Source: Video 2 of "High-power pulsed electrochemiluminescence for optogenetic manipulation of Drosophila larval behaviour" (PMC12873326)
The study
The authors develop semi-transparent electrochemiluminescence devices (ECLDs) as light sources and test them for optogenetics in Drosophila larvae. A larva sits in a water droplet (about 3 mm across) on the device and is filmed from underneath, through it, on an inverted microscope.

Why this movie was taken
It shows a first instar larva confined in a droplet without light stimulation; a companion movie shows a second instar larva. The paper says all experiments used larvae with 412-GAL4 driving CsChrimson-mVenus, a light-gated cation channel, in 'Down and Back' (DnB) interneurons. Whether this animal was fed the cofactor all-trans-retinal is not stated. It is a single greyscale view under infrared light (peak 853 nm), outside the channel's excitation range; grey levels show infrared brightness, not a fluorescent marker. Methods: 2x objective, 20 frames per second. No clock or scale bar is visible in the supplied frames, and the playback rate relative to real time is not stated.

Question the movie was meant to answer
How does a first instar larva behave, in posture and movement, when confined in a water droplet without light stimulation?

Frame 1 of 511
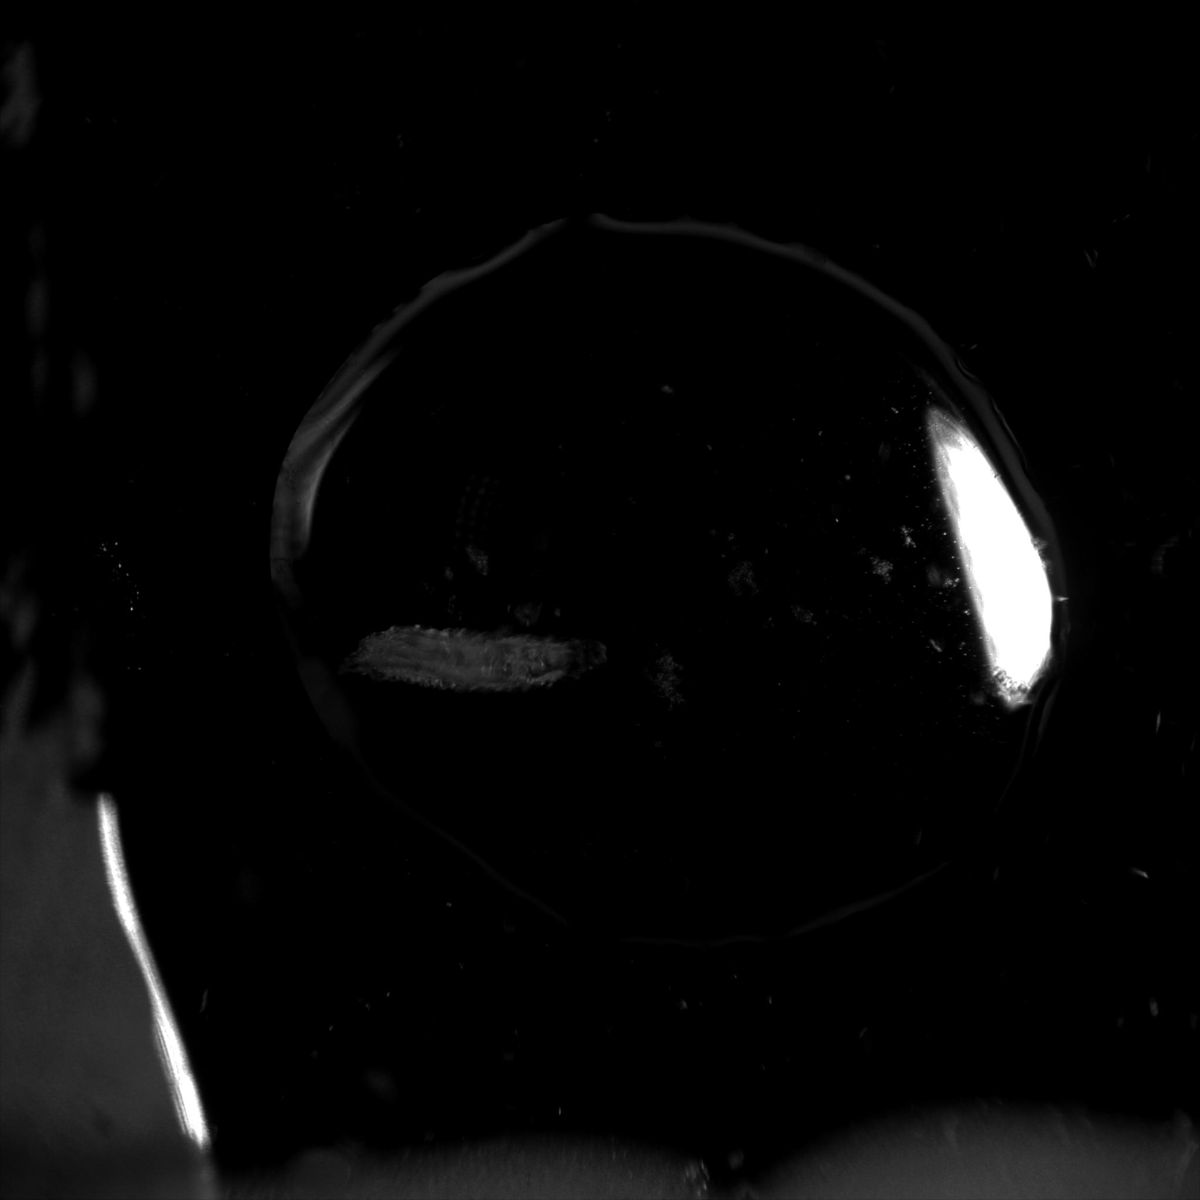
The animal is a first instar Drosophila larva, a soft, segmented tube whose body-wall muscles work against pressurised haemolymph. Larvae normally crawl by waves of segmental contraction passing along the body, and turn by contracting one side more than the other; motor circuits in the ventral nerve cord generate both patterns. In water, with less grip for the cuticle's denticle belts, those same contractions may produce bending rather than progress, while surface tension at the droplet's rim probably keeps the larva inside.

The DnB interneurons carry CsChrimson. Other work places them downstream of nociceptive and touch-sensitive neurons, where their activation promotes C-shaped bending and helps drive escape rolling. Here they receive no light stimulus, and the infrared illumination should not open the channel, so the movie probes the larva's own behaviour under confinement, the baseline for any light-evoked bend.

At this moment the larva lies almost straight, spanning about a third of the droplet (roughly 1 mm) with one tapered end near the rim. Neither flank is strongly shortened, so muscle tone appears roughly balanced left to right. Lengthwise streaks inside may be tracheae or gut. One frame cannot tell rest from a pause between bends, and I cannot yet identify the head with confidence.

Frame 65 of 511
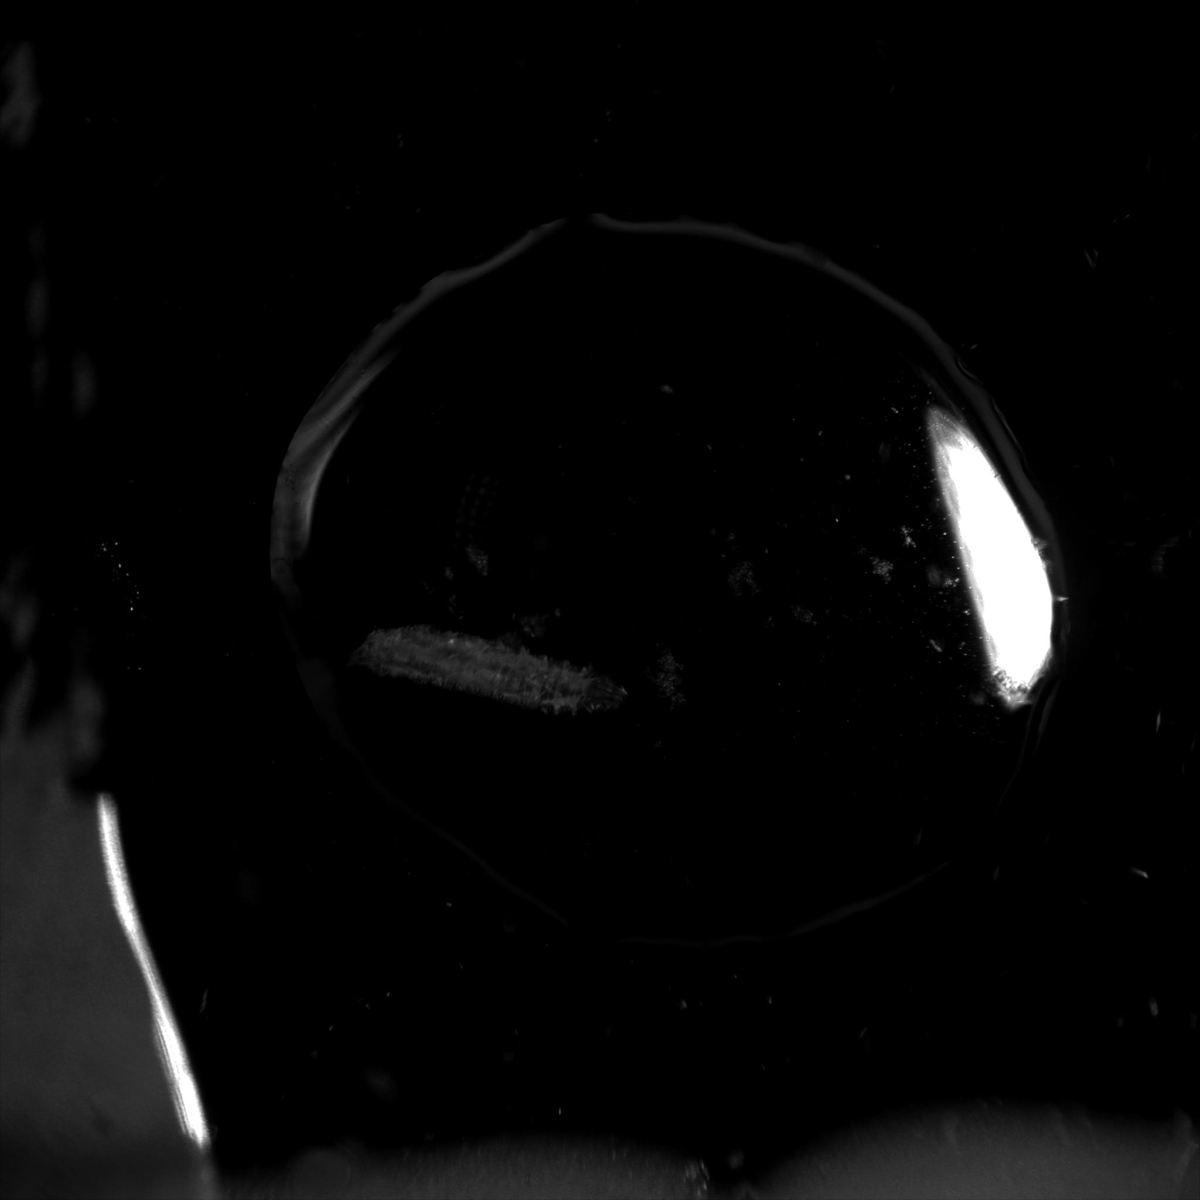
The larva is awake and makes bending and reaching strokes, swinging and stretching one end while barely travelling. It is already shortening as the movie opens; the end away from the rim swings to one side and extends, then pulls back and its tip hooks briefly the other way as the body shortens by about a seventh. It then swings back to the first side and reaches out again.

This resembles head casting, so the mobile, telescoping end is probably the head. The second retraction has an order: segments of the front half draw tailward over about four frames while the rear is nudged out toward the rim. The rear then slides inward by about 7% of body length, and the front re-extends last, more slowly. Longitudinal muscles probably shorten the front first and haemolymph pressure restores length, with stronger contraction on alternating flanks steering it. On agarose, newly hatched larvae crawl almost only forward, by tail-to-head waves [PMC3616270]. A front-first stroke does not look like a plain forward step, and could be a head withdrawal or the start of a backward wave; I cannot follow contraction through the rear half.

The bends are shallow and reverse without any light stimulus, so they probably come from the larva's own motor activity. No C-shaped bend or roll is evident.

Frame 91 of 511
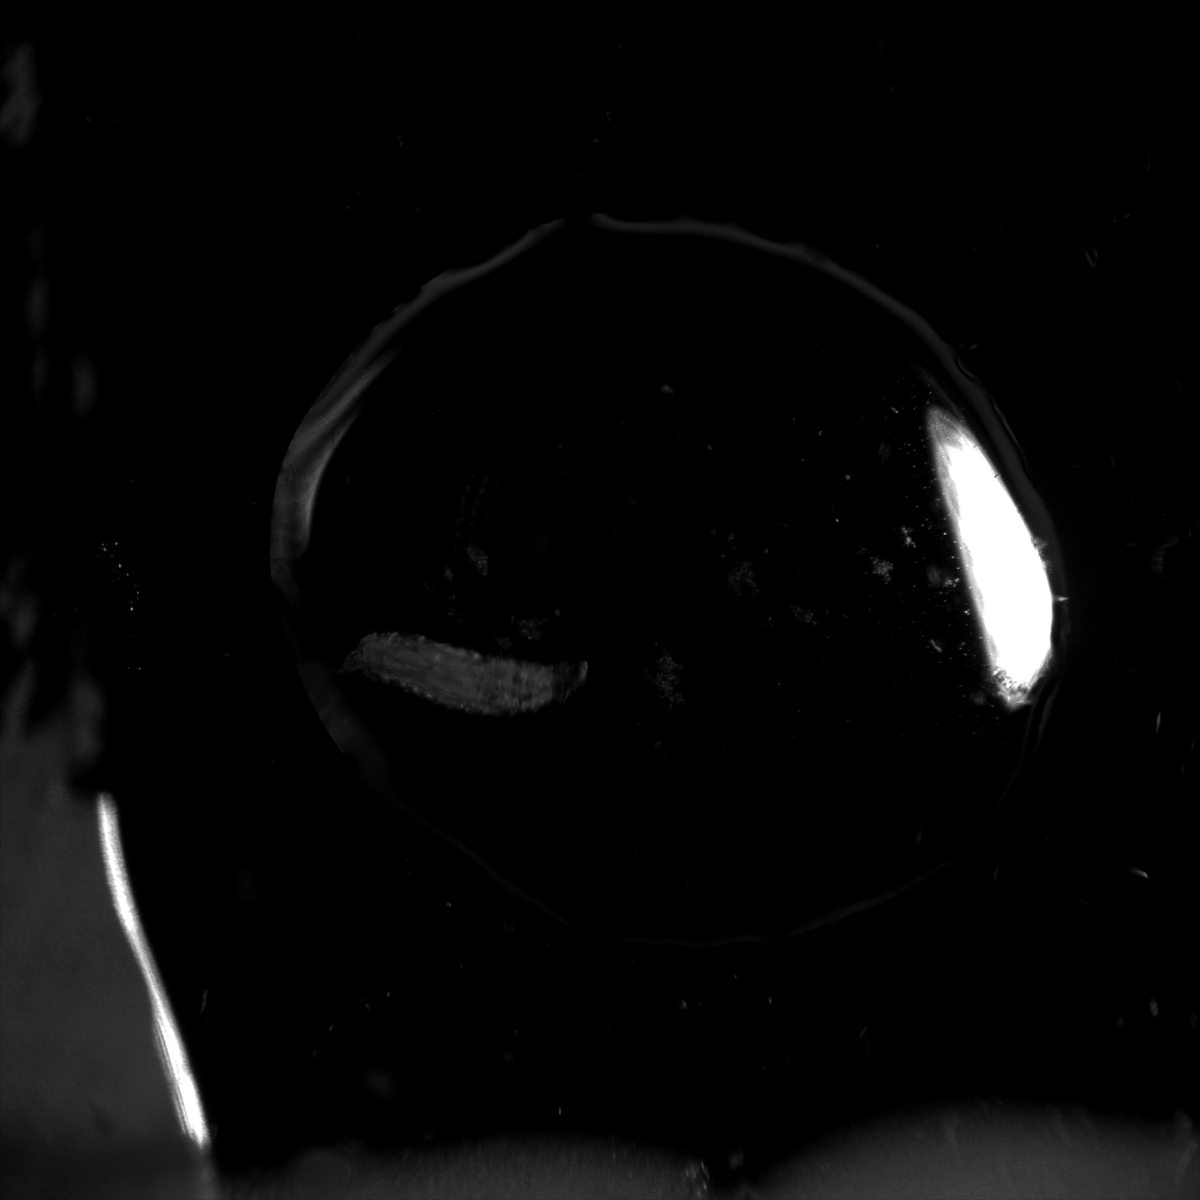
The larva pauses, then begins another retract-and-bend stroke like the one before, peaking about 48 frames after it (about 2.4 s if each frame is one exposure at 20 frames per second). For about the first two-thirds of the interval it holds its front end extended with almost no change in posture, so the earlier head casting comes in bouts rather than continuously. The presumed head then draws back, and in the last few frames it also curves away from the side it had been reaching toward. The end-to-end span falls by roughly an eighth, while the end near the rim moves only slightly outward.

The front segments again draw back while the rear hardly moves, so the larva probably contracts longitudinal muscles on both flanks of its front half to shorten, and more strongly on the inner flank to bend. Cross-banding in the front half fits compressed segments folding the cuticle, though movement blur may contribute. Shortening again accompanies a reversal of bend, suggesting one repeated motor sequence. In the isolated nervous system, left-right asymmetric activity accompanies backward waves more often than forward ones [PMC4637366], so a front-led retraction with a bend could be one such combination. A failed crawling stroke or withdrawal from touch remains possible. The bend is about as deep as in the earlier stroke and confined mainly to the front half, short of a whole-body C.

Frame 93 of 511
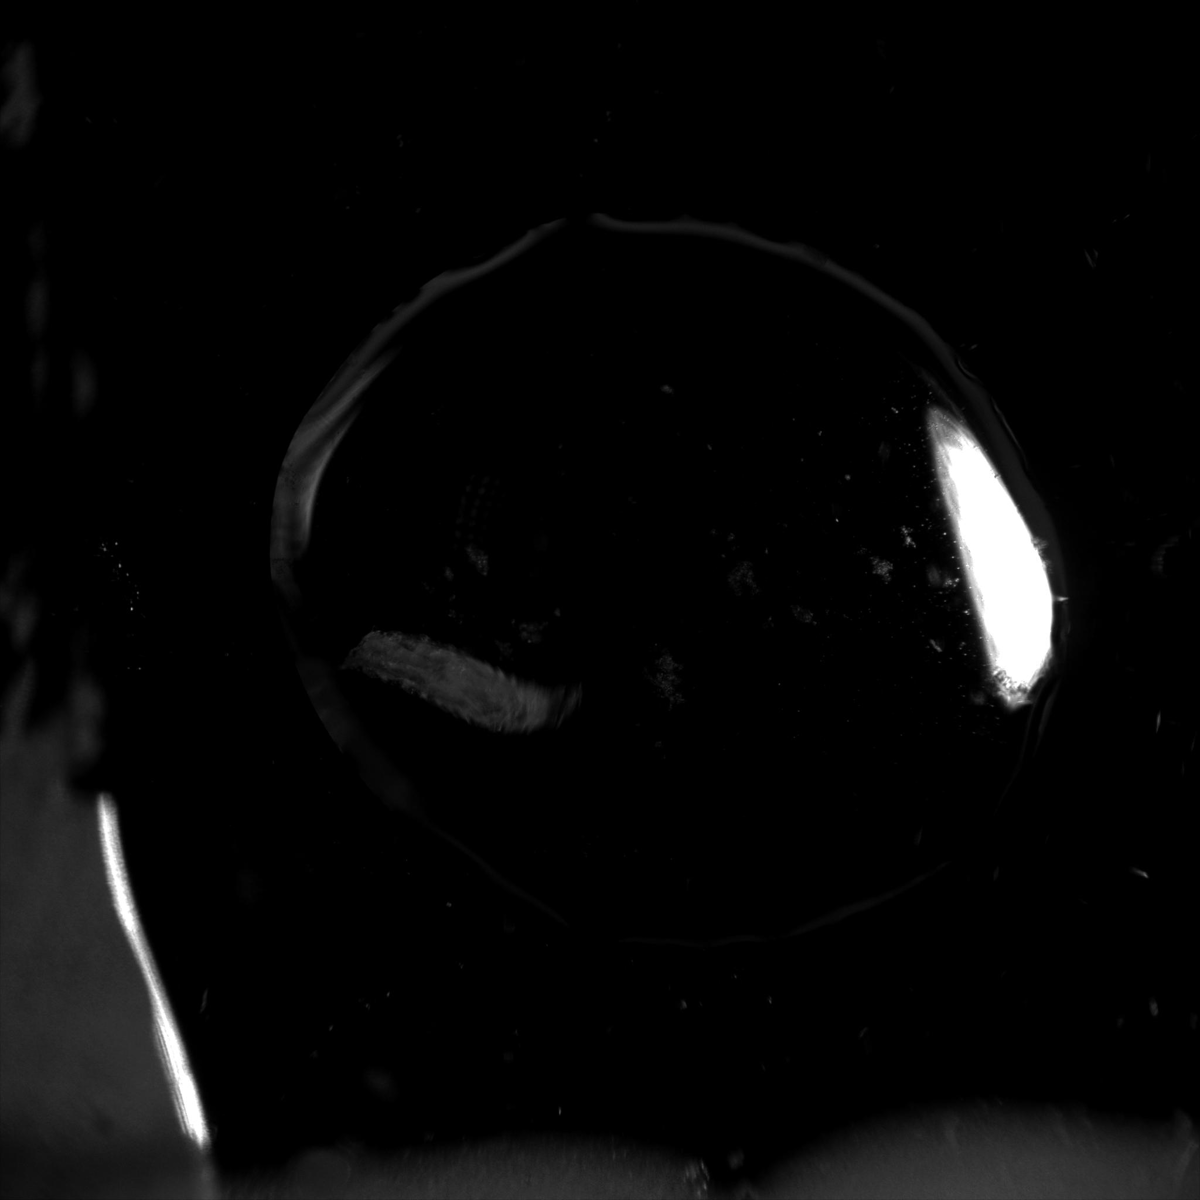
The larva turns the retraction into a fast sideways sweep. Its front half swings toward the outer, convex side of the bend while the presumed head tip trails, still hooked the other way, and the end near the rim stays almost fixed. End-to-end span barely changes, so the shortening has nearly stopped and the larva is now mainly bending. The rear half stays fairly straight, and the curve sharpens in the front third.

The trailing tip has two plausible causes: the larva still contracts the inner flank of its front segments while segments farther back swing the trunk the opposite way, or water drag holds back a more relaxed tip. If each frame is one camera exposure, the sweep takes about 0.1 s, fast enough for a brisk muscular stroke rather than drift.

The streaks are strongest in the fastest-moving part and run along its path, so the earlier cross-banding was probably mostly movement blur rather than cuticle folds. The bend is still not a whole-body C.

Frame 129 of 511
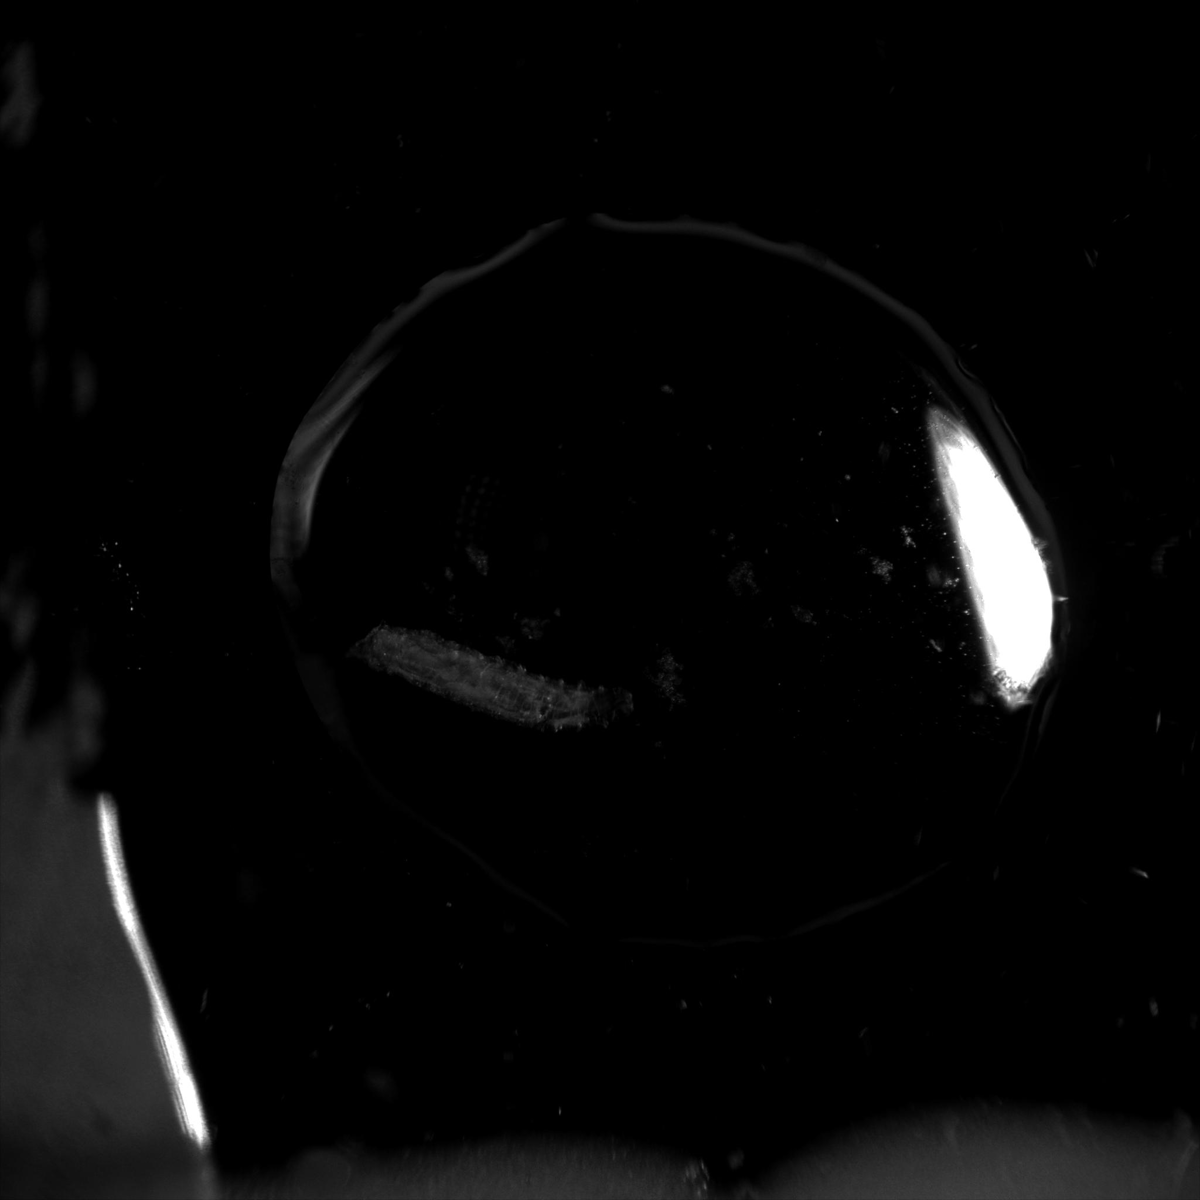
The larva finishes the sweep, then relengthens and resumes its outward reach, completing another retract, swing and extend cycle. Early in the interval it is short and nearly straight, with its trunk turned toward the side it was sweeping to and the tip's hook gone. A narrow front tip then pushes out quickly and bends slightly back the other way. After a slower phase the trunk follows, leaving a gently curved body about a fifth longer end to end than at the start.

The longitudinal muscles probably relax, letting haemolymph pressure push telescoped front segments outward; the slender tip strengthens its identification as the head. The hook's loss fits either a relaxed tip catching up or release of the flank contraction.

With the body still, fine cross-lines and beaded flanks remain sharp, so some earlier banding may have been real cuticle folds. As the sweep ends the rear shifts by about a twentieth of body length, as it did in the first stroke, and then holds: the cycle produces reorientation, not clear travel, and no C-bend or roll.

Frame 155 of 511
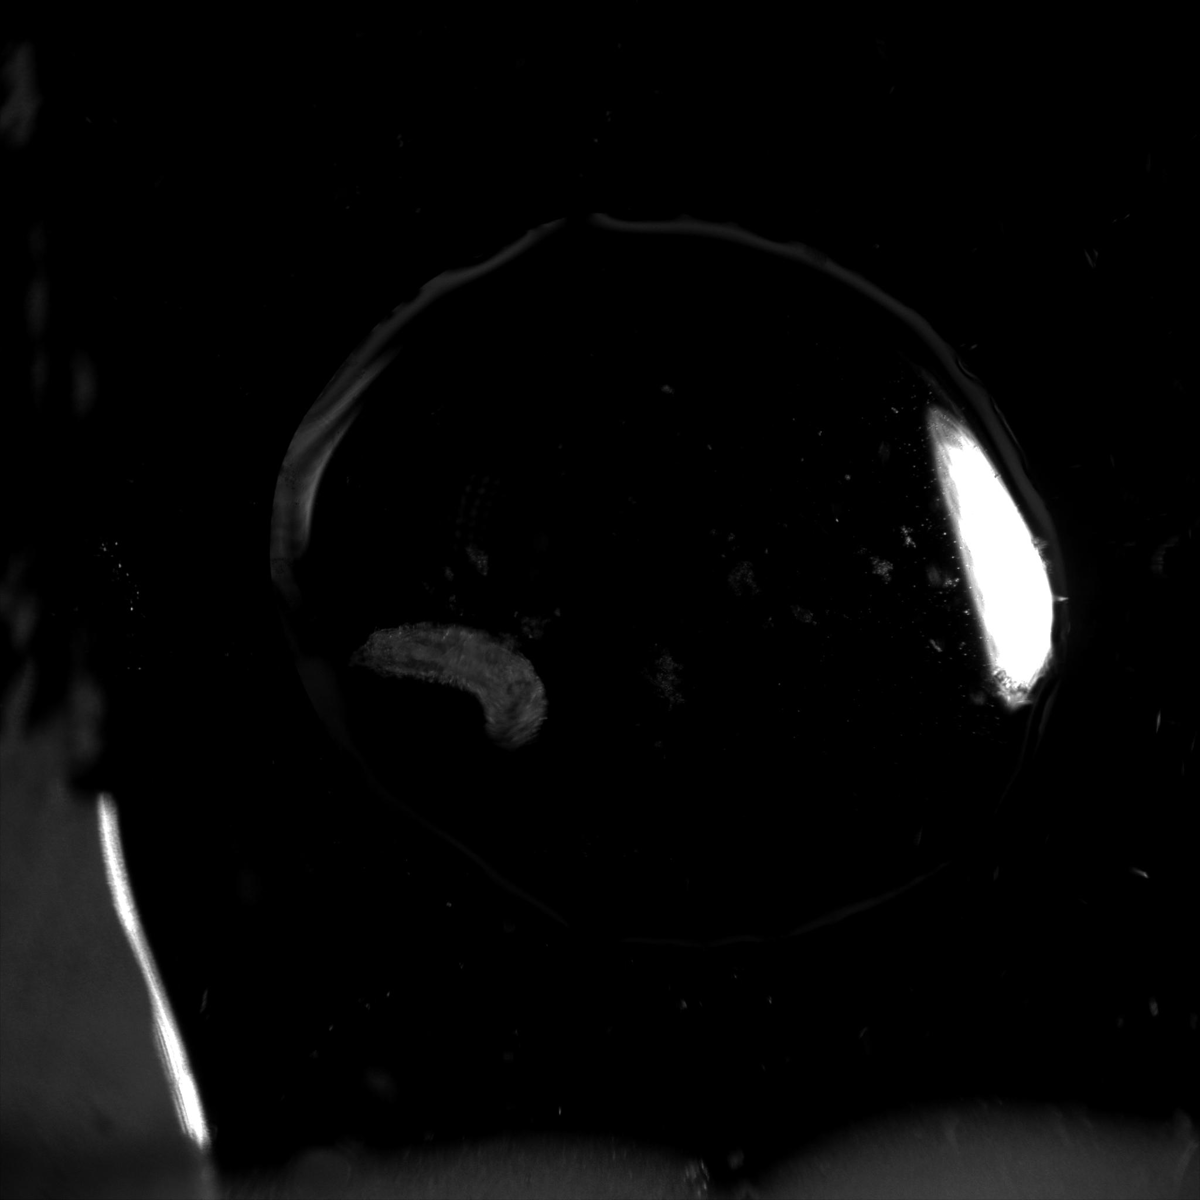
The larva ends another pause with its deepest bend so far, folding its front half into a J. For about the first half of the interval it stays extended, with only small probing movements of the head tip. The tip then turns toward the flank opposite its earlier slight curve, and bending and shortening deepen together, fastest at the end. If each frame is one exposure, the fold takes about half a second.

The front now lies nearly at right angles to the rear. The body has shortened by roughly a fifth along its curve, so this is more than a passive bend: longitudinal muscles probably contract on both flanks, but harder on the inner one. The trunk bows toward the outer side while the rim-side end stays nearly fixed.

Retraction with bend reversal recurs, supporting a repeated motor sequence, though touch from debris near the head could have triggered this withdrawal. The bend approaches a C without light stimulation, so bend depth alone would not prove DnB activation. No roll is visible.

